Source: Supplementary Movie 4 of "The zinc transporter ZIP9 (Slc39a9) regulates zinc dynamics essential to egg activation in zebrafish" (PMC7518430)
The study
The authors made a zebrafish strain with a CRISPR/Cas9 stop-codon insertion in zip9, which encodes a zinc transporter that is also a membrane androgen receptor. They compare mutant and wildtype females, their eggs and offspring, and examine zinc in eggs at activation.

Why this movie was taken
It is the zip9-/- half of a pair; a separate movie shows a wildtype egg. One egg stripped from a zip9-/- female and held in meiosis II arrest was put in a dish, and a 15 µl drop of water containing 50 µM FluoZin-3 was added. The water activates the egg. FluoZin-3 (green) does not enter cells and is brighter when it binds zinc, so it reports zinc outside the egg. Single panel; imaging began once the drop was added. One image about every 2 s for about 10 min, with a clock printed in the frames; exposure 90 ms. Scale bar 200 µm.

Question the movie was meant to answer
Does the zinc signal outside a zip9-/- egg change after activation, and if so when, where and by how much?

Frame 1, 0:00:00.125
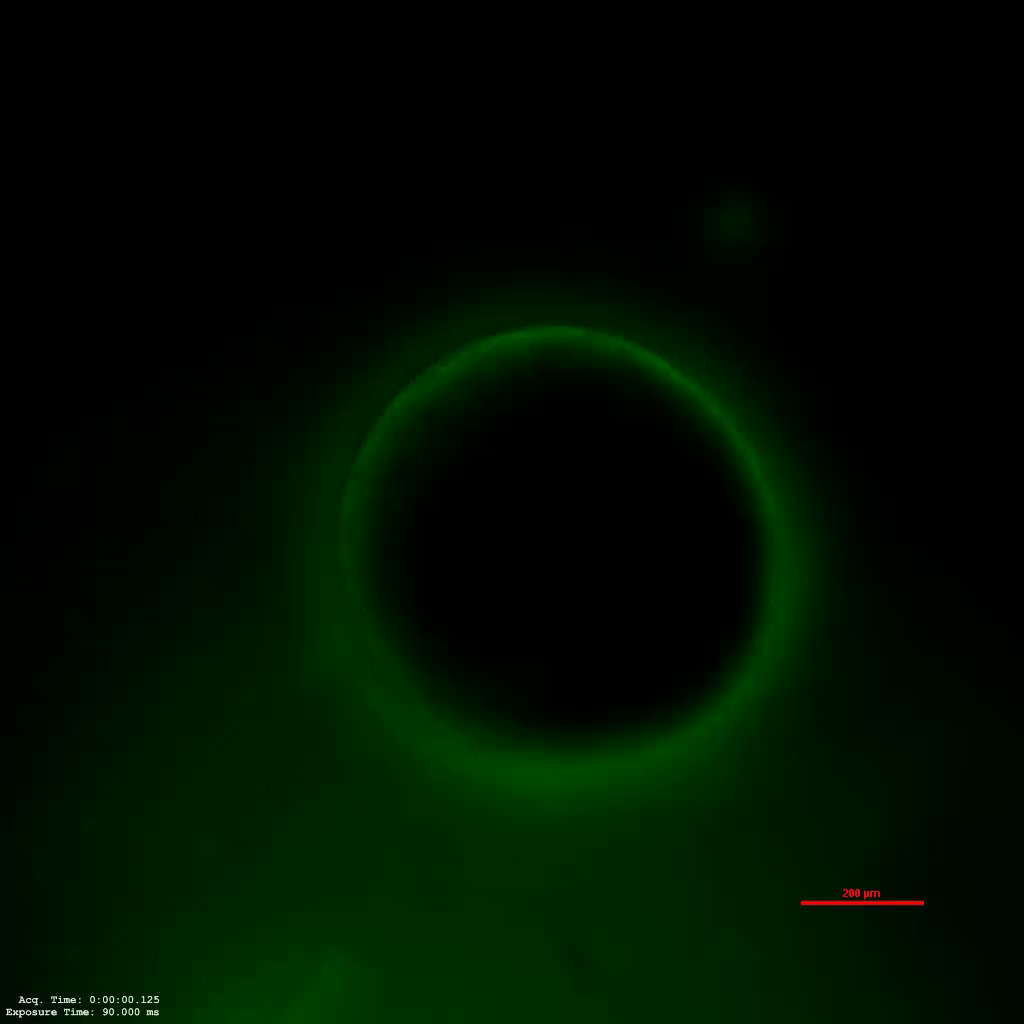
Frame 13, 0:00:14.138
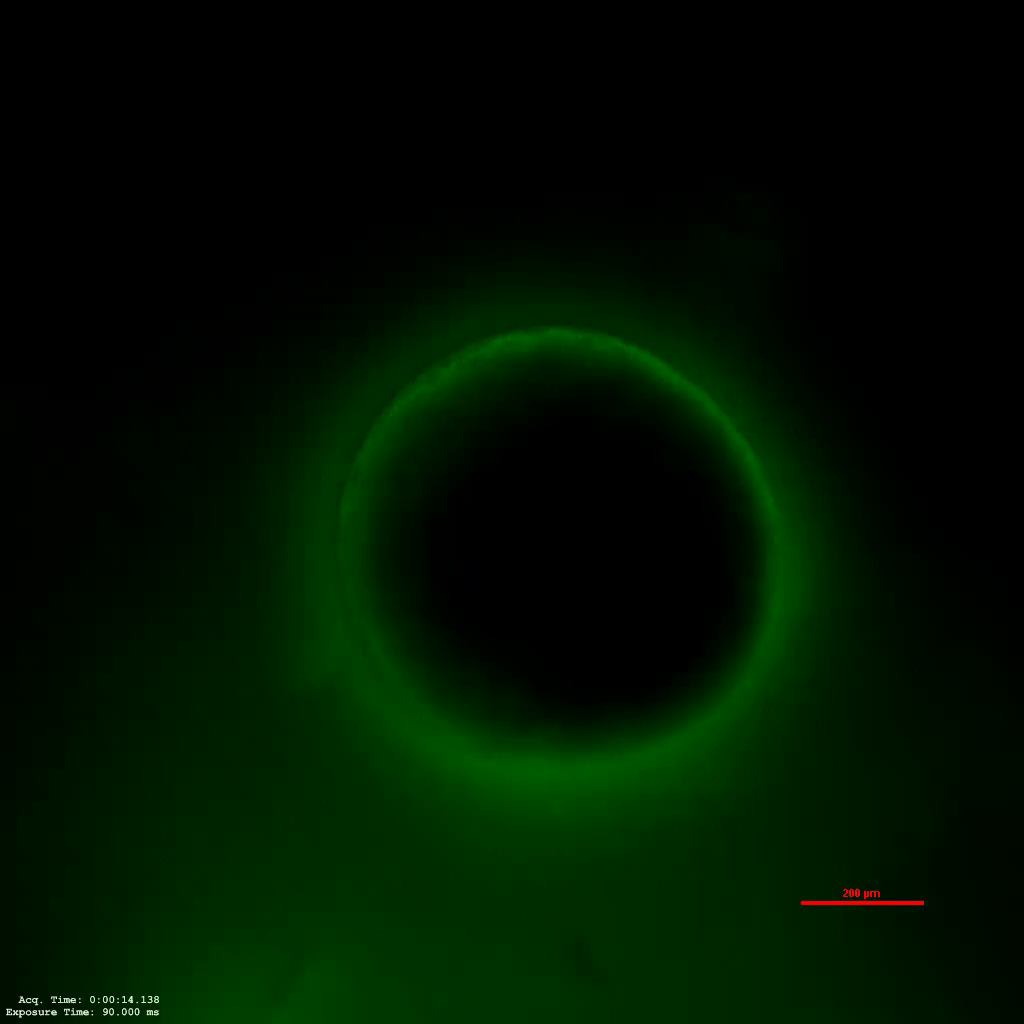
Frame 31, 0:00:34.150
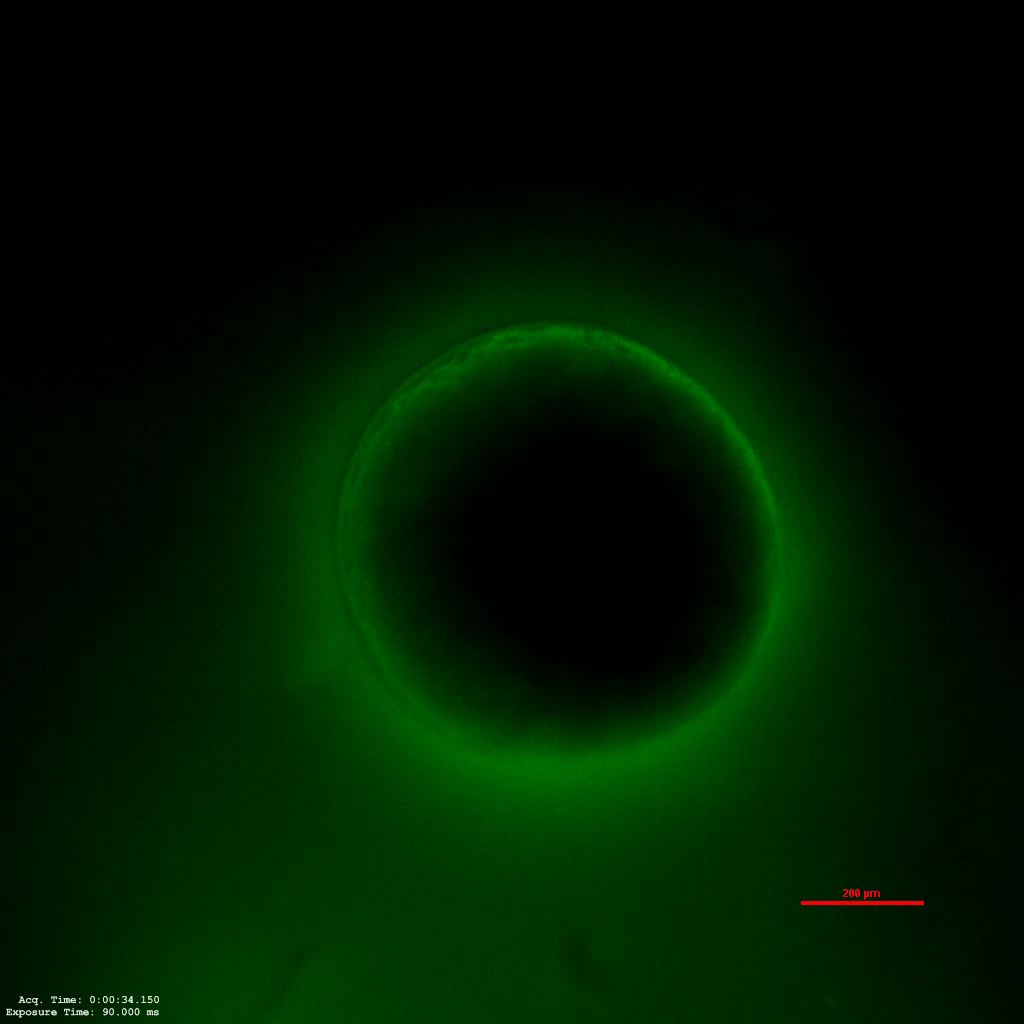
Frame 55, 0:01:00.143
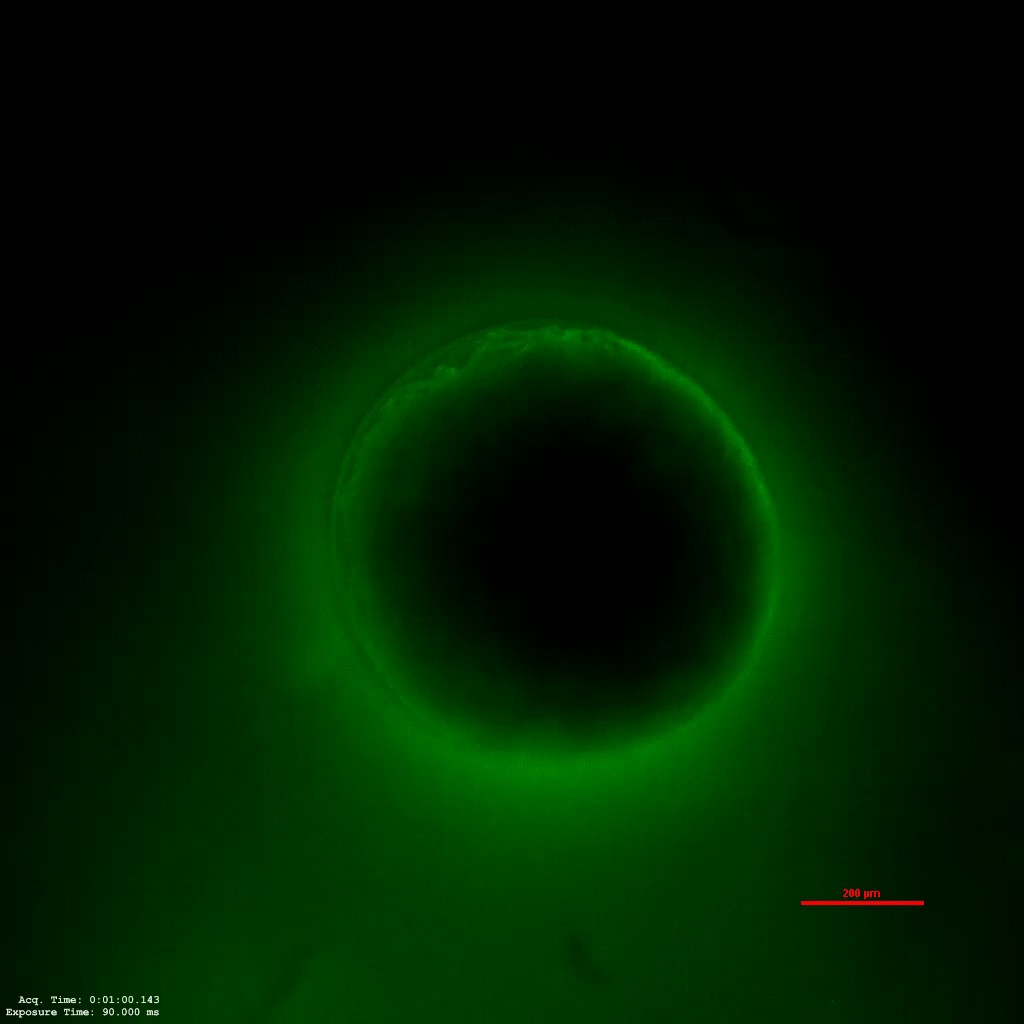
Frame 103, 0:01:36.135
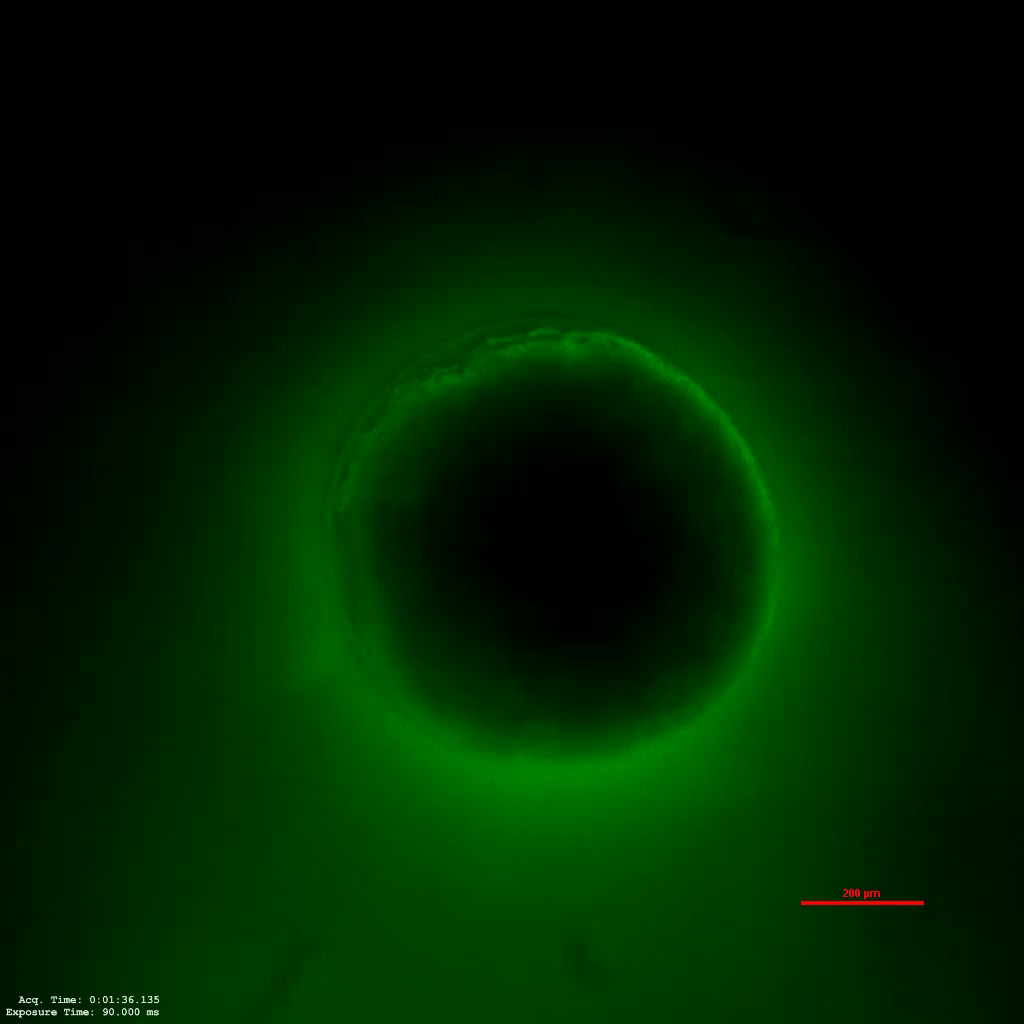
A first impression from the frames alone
Zinc-reporting signal rises early, spreads outward with a delay, and never forms a polar crescent. Seen: the FluoZin-3 halo builds smoothly around the whole mutant egg, mostly within two minutes, with no flash, wave or local crescent. Fluid farther away rises later. From the notes: the near halo reaches half its gain by about 0:45, the far fluid by about 1:41, and a wildtype egg in the paired movie shows a strong one-sided crescent. Inference: the outward delay favours a source around the egg over simple bath mixing. That source could be a weak diffuse efflux through a route that does not need ZIP9, or zinc desorbing from the chorion or ovarian fluid. The missing crescent could reflect small zinc stores, a releasing pole facing out of view, or weak activation of this egg.

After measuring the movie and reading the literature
Mutant egg's zinc halo spreads outward, without crescent
Around one activated zebrafish egg lacking the zinc transporter ZIP9, a weak zinc signal rises on all sides at once and reaches farther fluid later; the paper already reports the weak rise and its fade, and the same outward delay is seen around normal eggs.

When a zebrafish egg meets water it empties cortical vesicles, and in wildtype this puts zinc into the surrounding fluid. What does the fluid around one zip9-/- egg show, and what does that say about the source?

First, what could not be tested. There is one mutant egg, with no unactivated or rinsed egg, zinc-insensitive dye or brightfield image. The cause of the halo and the reason for the missing crescent are therefore inference.

The observation itself holds. Half of the gain arrives at 30 s beside the egg, 58 s at 480-540 um from the centre, 101 s at 660-720 um and 117 s at 720-800 um. The order holds in 7 of 7 testable sectors; the eighth is black-clipped. Gain at the surface is even: the brightest 30-degree sector is 1.1 to 1.2 times the median, against 4 to 6 times in the paired wildtype egg measured the same way.

A source at the egg is supported, but less exclusively than claimed. The halo is already 43% of its peak at the first frame, and wildtype Movie 3 also starts with one. The buffer was only wicked away, so carried-over zinc remains possible. A diffusion model fits, but with faster spreading than I expect for this dye, and it cannot tell a burst from a leak. The lag is not a mutant property: it appears in 2 of 2 wildtype extracellular movies.

The late fade is partly spreading. From 240 to 420 s the outer field gains about 60% of what the inner zones lose; after 420 s every zone falls, so loss from the field or bleaching must also act.

The paper already plots the weak rise, peak and decline in five to six mutant eggs and shows this egg. It reports asymmetry only in some eggs, and a supplementary wildtype egg has a nearly even rim with one bright spot. A missing crescent in 1 of 1 mutant egg is weak evidence about genotype. Vesicle spots in one mutant egg persist more than in one wildtype egg, which agrees with smaller stores or partial exocytosis. No ZIP9-independent exit is needed, since the paper places ZIP9 in loading. The nearest opened result elsewhere is mouse ZIP10 loss, which abolishes zinc sparks despite calcium oscillations.

Verdict: a sound observation, largely in the paper, with an ordinary explanation. Left over is the timing against distance in one egg. Several mutant eggs with marked poles, rinsed and unactivated controls, and a zinc-insensitive dye would change this.

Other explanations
1. Carried-over zinc from buffer, ovarian fluid or chorion. About 28% as main source; needs rinsed and unactivated eggs, not available. For: even, bright at frame 1 in mutant and in wildtype Movie 3; buffer with 0.5% BSA was only wicked away. Against: total signal grows to about 4 min; Movie 5's silent side is nearly dark to 100 s, though that egg was washed and the display black is clipped.
2. Dye arrival or bath mixing alone. About 10%. For: high fitted D. Against: surface-first order; lower far field already lit and flat at t=0.
3. Releasing pole facing up or down, as the reason for no crescent. About 35%, compatible with the best explanation. For: even gain; haze over egg centre 0 to 7 grey levels at 138 s. Against: no direct evidence either way, as there is no brightfield.
4. Weak activation as a contributor. About 30%. For: the chorion does not lift as in wildtype, and only 24% of mutant eggs elevated normally. Against: x2.3 rise, which carry-over could also give.
5. Clipping, repeats, bleaching. Lag survives with unclipped pixels and clock time. Bleaching alone would not favour the near ring, but it may contribute after 420 s, when all zones fall.

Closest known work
Nearest: PMC7518430 (source, opened): same egg, weak rise, peak and decline, some asymmetry. Left over: timing against distance and the angular measure, in one egg.
PMC7423145 (opened, passages): six of seven zebrafish eggs release zinc on hydration by FluoZin-3; wildtype; no radial lag in the passages read.
PMC12698087 (opened, passages): mouse eggs lacking Slc39a10/ZIP10 show calcium oscillations but no zinc sparks. Same idea (a loading ZIP limits release); different gene and animal, and release absent rather than weak.
PMC13669407 (opened, passages): Xenopus zinc wave at fertilization; no mutant found.
PMC11821946 (opened, passages): zebrafish cortical granule review, passing mention of zinc sparks.
PMC4796984, PMC4845039 (not opened): mouse and human zinc sparks.

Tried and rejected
Dating release by diffusion fit: source duration and start on grid edge; wildtype fits worse, R2 0.80-0.95. Late fade as mostly redistribution: narrowed, because after 420 s every zone falls, and mutant haze within 380 um falls while wildtype's stays nearly flat. Surface-first in all eight sectors: narrowed to 7 testable. Two upper sectors fade most near the egg (0.48, 0.53), where the outline deforms, so that part may be geometry. Lag as mutant-specific: rejected; wildtype quiet side 54 s near, 149 s at 660-720 um, partly fed by its crescent. Mutant as wildtype minus crescent: rejected. Total zinc between eggs: dropped, wildtype saturates in 2.3% of pixels.

